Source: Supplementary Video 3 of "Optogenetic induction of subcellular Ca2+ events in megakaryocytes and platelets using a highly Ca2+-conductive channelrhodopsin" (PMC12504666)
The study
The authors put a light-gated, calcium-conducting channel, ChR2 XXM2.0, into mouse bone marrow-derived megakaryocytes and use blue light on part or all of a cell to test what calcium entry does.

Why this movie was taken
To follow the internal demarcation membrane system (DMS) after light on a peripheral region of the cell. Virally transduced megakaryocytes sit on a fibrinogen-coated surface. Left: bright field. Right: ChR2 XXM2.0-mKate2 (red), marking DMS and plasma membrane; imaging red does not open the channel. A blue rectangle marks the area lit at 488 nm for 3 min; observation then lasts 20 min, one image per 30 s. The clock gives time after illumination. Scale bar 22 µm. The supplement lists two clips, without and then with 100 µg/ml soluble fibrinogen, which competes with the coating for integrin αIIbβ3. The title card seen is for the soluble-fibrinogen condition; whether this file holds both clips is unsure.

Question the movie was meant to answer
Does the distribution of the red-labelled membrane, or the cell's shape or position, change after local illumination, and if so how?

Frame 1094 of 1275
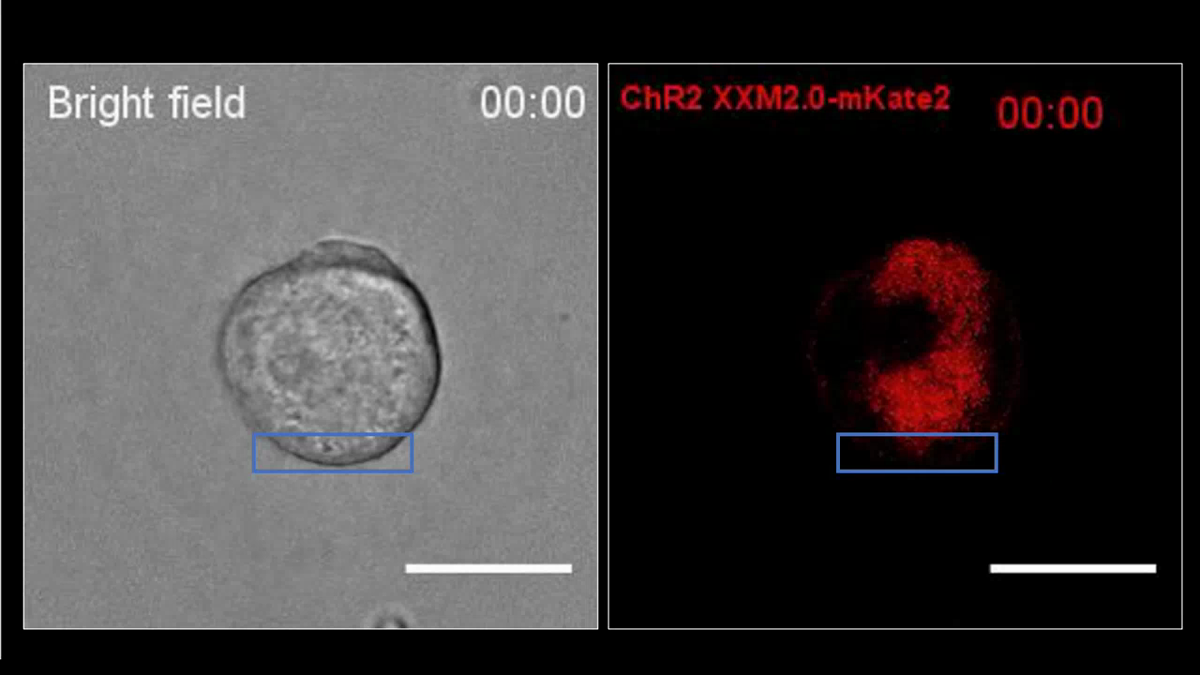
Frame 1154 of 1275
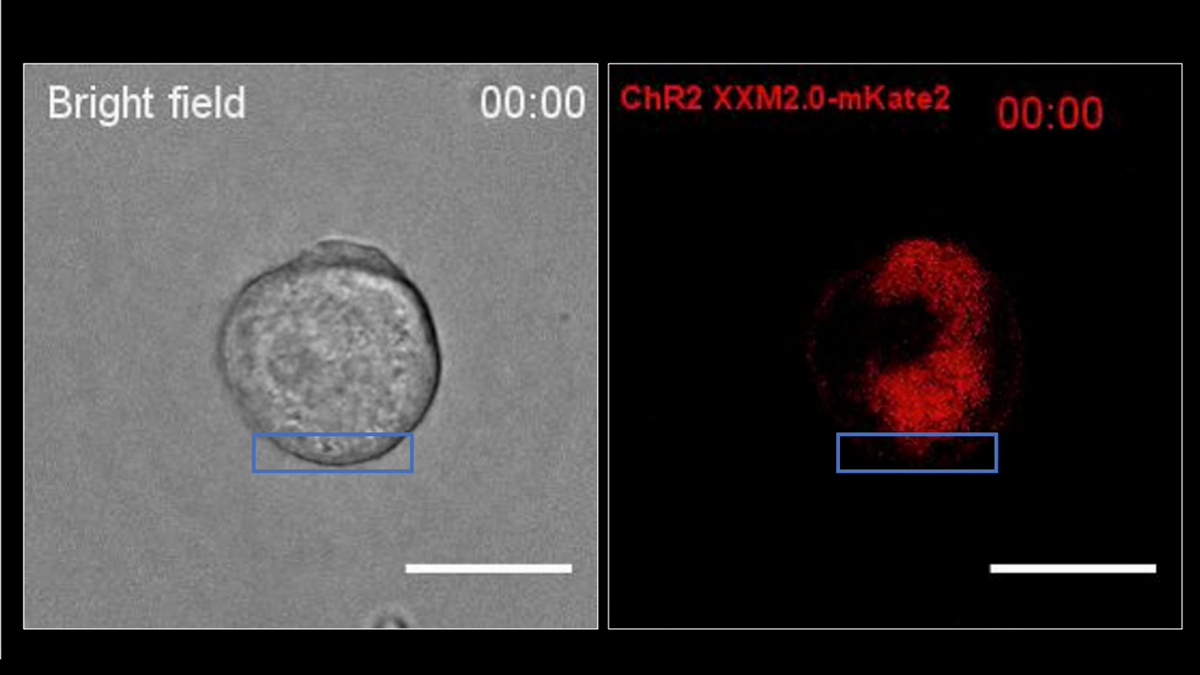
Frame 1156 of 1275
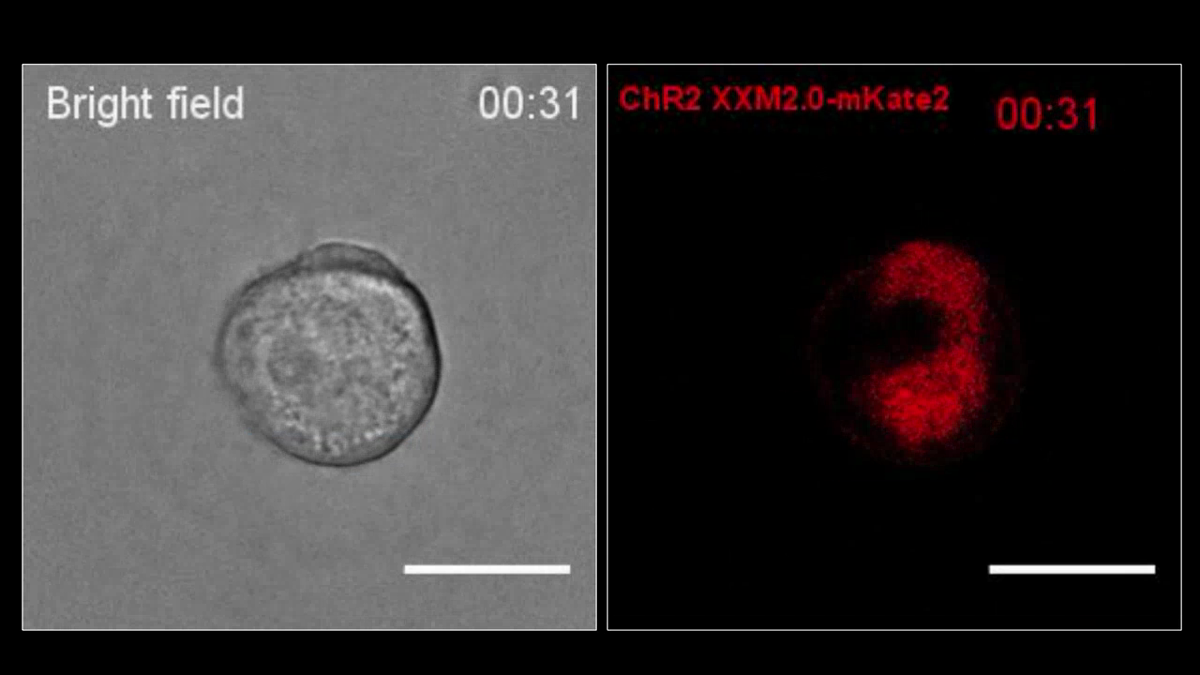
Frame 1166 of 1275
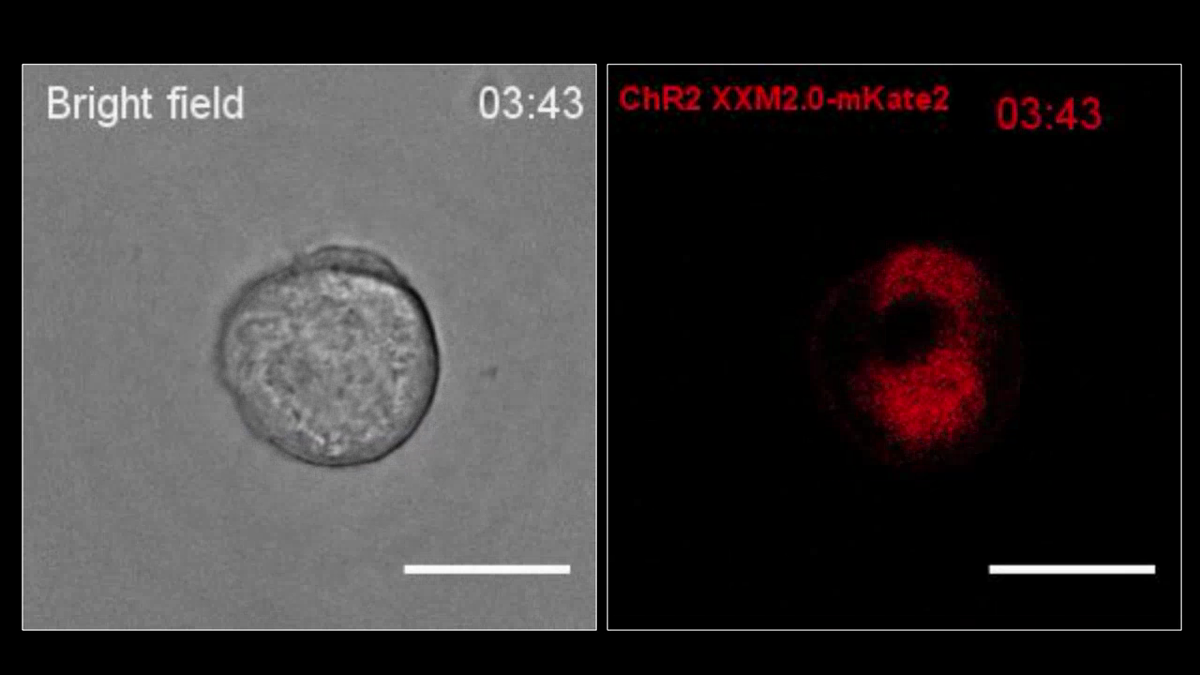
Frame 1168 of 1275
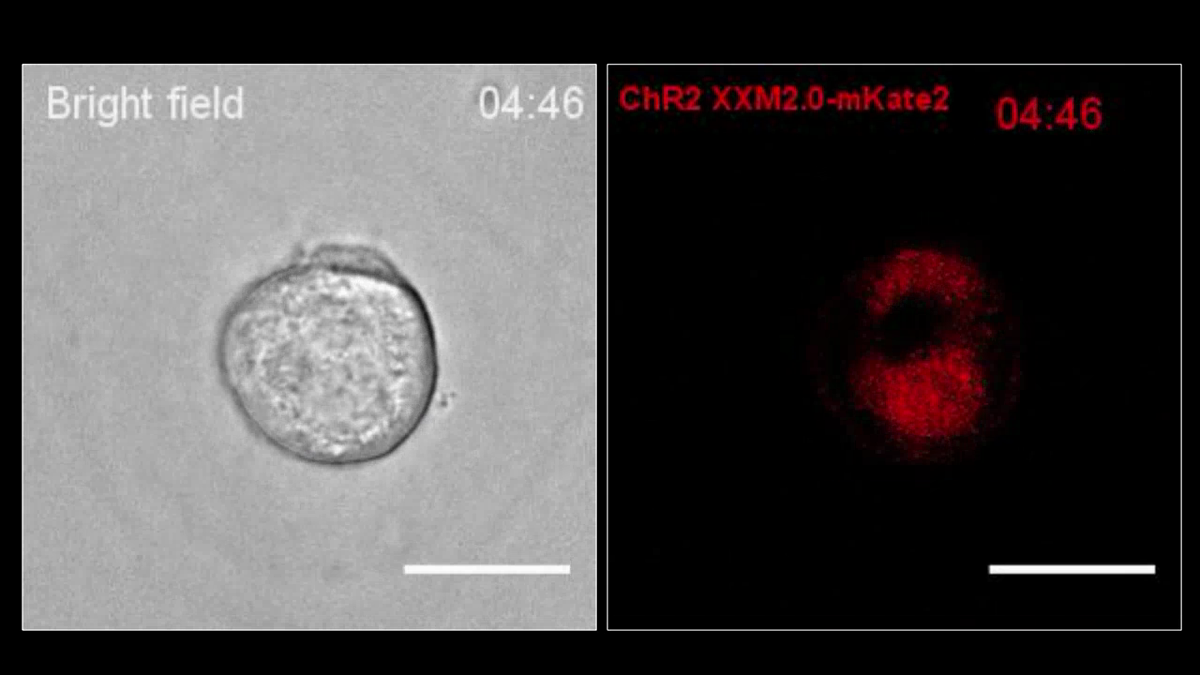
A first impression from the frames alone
DMS polarity arises by selective loss of the far pool while the near pool stays in place. Seen: the near pool is in almost the same place in the cell at 00:00, 10:05 and 19:49. It does not brighten, and it later flattens and draws its tip back from the lit edge. The far pool fades almost completely. Established: net transport of membrane toward the light at constant focus should enlarge or brighten the receiving pool, apart from bleaching. Inference: the shift in the DMS centre toward the lit side is largely arithmetic, because one pool disappears. Local stabilisation of DMS near the lit side, with disassembly, resorption or out-of-plane displacement of the distant pool, would be a different mechanism from attraction to calcium.

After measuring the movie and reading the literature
In one cell, polarity appears by unequal loss
In one platelet-forming cell lit with blue light at one edge, the internal membrane looks lopsided toward that edge because most of the far-side membrane vanishes from the imaged slice, while the near-side membrane dims less and gathers no extra; why this happens, and whether light causes it, is untested.

What could not be tested comes first. This is one cell in one focal plane, with no unlit partner, bleaching reference or nuclear stain in the clip. The cause of what follows is therefore open, and so is any role of light: this cell's membrane shift (2.6-3.1 µm) is about the mean of the paper's red-light controls, read by eye from Fig. 6f.

Megakaryocytes store membrane for future platelets in an internal network, the DMS. The paper lights one edge of a cell, lets calcium in, and reports that the DMS polarizes toward that edge even when crawling is blocked. Does membrane gather near the light, or is it lost elsewhere?

In this cell (1 of 1) the first reader was right about the main fact. From 00:31 to 19:49 the far half of the label falls to 10% and the near half to 67%, and the near half never rises. The label centre moves 2.6 µm toward the light. Changed amounts alone would give 4.3 µm; changed positions alone would give 0.8 µm the other way. In this plane, the shift comes from unequal loss. 'Stays in place' holds for about 8 min; then the texture there moves about 1.2 µm away from the light. The near-left quarter does gain 20% by 10 min, at less than the near-right's loss, so some transport is not excluded.

Bleaching alone cannot make the inequality. In clip 1 an unlit neighbour kept about 94% of its label while the lit cell lost half, but that cell crawls, so the near/far pattern is not repeated anywhere.

Stabilised near membrane with far membrane dismantled is not shown. Little happens for almost four minutes. By about 9 min the far pool has collapsed while the dark void, presumably nucleus, moves about 4 µm sideways and 1.6 µm into the far side. An oval body appears there in bright field, and the cap that held part of the far pool blurs and goes. The arm linking the pools switches sides and the red outline shrinks. An interior that shifts or turns in depth fits this; so does focus drift, and the bright-field level jumps as the fast phase begins. My focus test could not decide.

Fig. 6e shows Z-stack images of this cell: by eye, far membrane is still much reduced at 20 min. That argues against pure drift, but its projection is not described, and its pre-light panel differs from the time-lapse plane. The paper's centre-of-mass plot cannot separate gain from loss.

Verdict: observation confirmed in one cell and plane; the arithmetic is sound and unstated in the paper; mechanism, light dependence and generality are untested.

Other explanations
1. Mainly focus drift (about 25%). For: cap blurs while an oval body sharpens, left edge loses contrast, red outline shrinks, bright-field step at 3:43-4:46, and the pre-light Z-stack panel already shows a central void with arms on both sides, like the 5-10 min frames. Against: right and far rims keep contrast; the post-light Z-stack panel lacks a far pool. Focus test undecided.
2. Local stabilisation near the light with far-side disassembly or resorption, the first reader's idea (about 10%). For: far -90%, near -33%. Against: no rise in the edge band (median 13 -> 11), near pool also falls and shifts, no evidence of breakdown.
3. Net transport of far membrane to the near pool (about 10%). For: near-left +20% by 10 min, left arm links the pools, bleaching could hide a gain. Against: near-right falls more, near half -10% by 10 min, near centroid moves away from light.
4. Bleaching alone (<5%). Uniform bleaching cannot give 0.10 against 0.67; a clip 1 neighbour kept about 94%, though in another recording. Near dimming may include bleaching.
5. Saturation or display (<2%): red peaks 158-212, no red step.

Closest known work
Nearest, opened: PMC12504666 (source). Same cell and same shift, read as polarization toward light. Left as new: only the split of that shift into loss and movement, in 1 cell and 1 plane.
PMC5481742 (opened, passages): Cdc42/RhoA downstream of GPIb in MK polarization; cites Cdc42 as important to polarize the DMS toward sinusoids. Same subject; no live near/far membrane budget in the passages read.
PMC11186502 (opened, passages): centrosome clustering before proplatelet formation; no DMS loss in the passages read.
PMC6211653, PMC8063926, PMC12364889: search abstracts only, not opened; no asymmetric DMS loss in the text shown. A Cdc42/F-actin DMS paper recalled from memory was not found: an untested lead.

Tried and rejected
Focus test from background texture: persistent pattern may be optical, drifting debris elsewhere, uninformative. Background patch registration lost lock after about 13 min. Outline at frame 1213 (23.6 µm) is a segmentation failure. Decomposition from the pre-light frame was biased by masking the blue box; there the positions-only term was +0.43 µm at 00:31 and -0.35 at the end, with total shift 3.34 and weights-only 4.52; 00:31 used instead. Fig. 6e pixels not available to scripts, judged by eye. Clip 1 sums are thresholded and masked around box and scale bar.

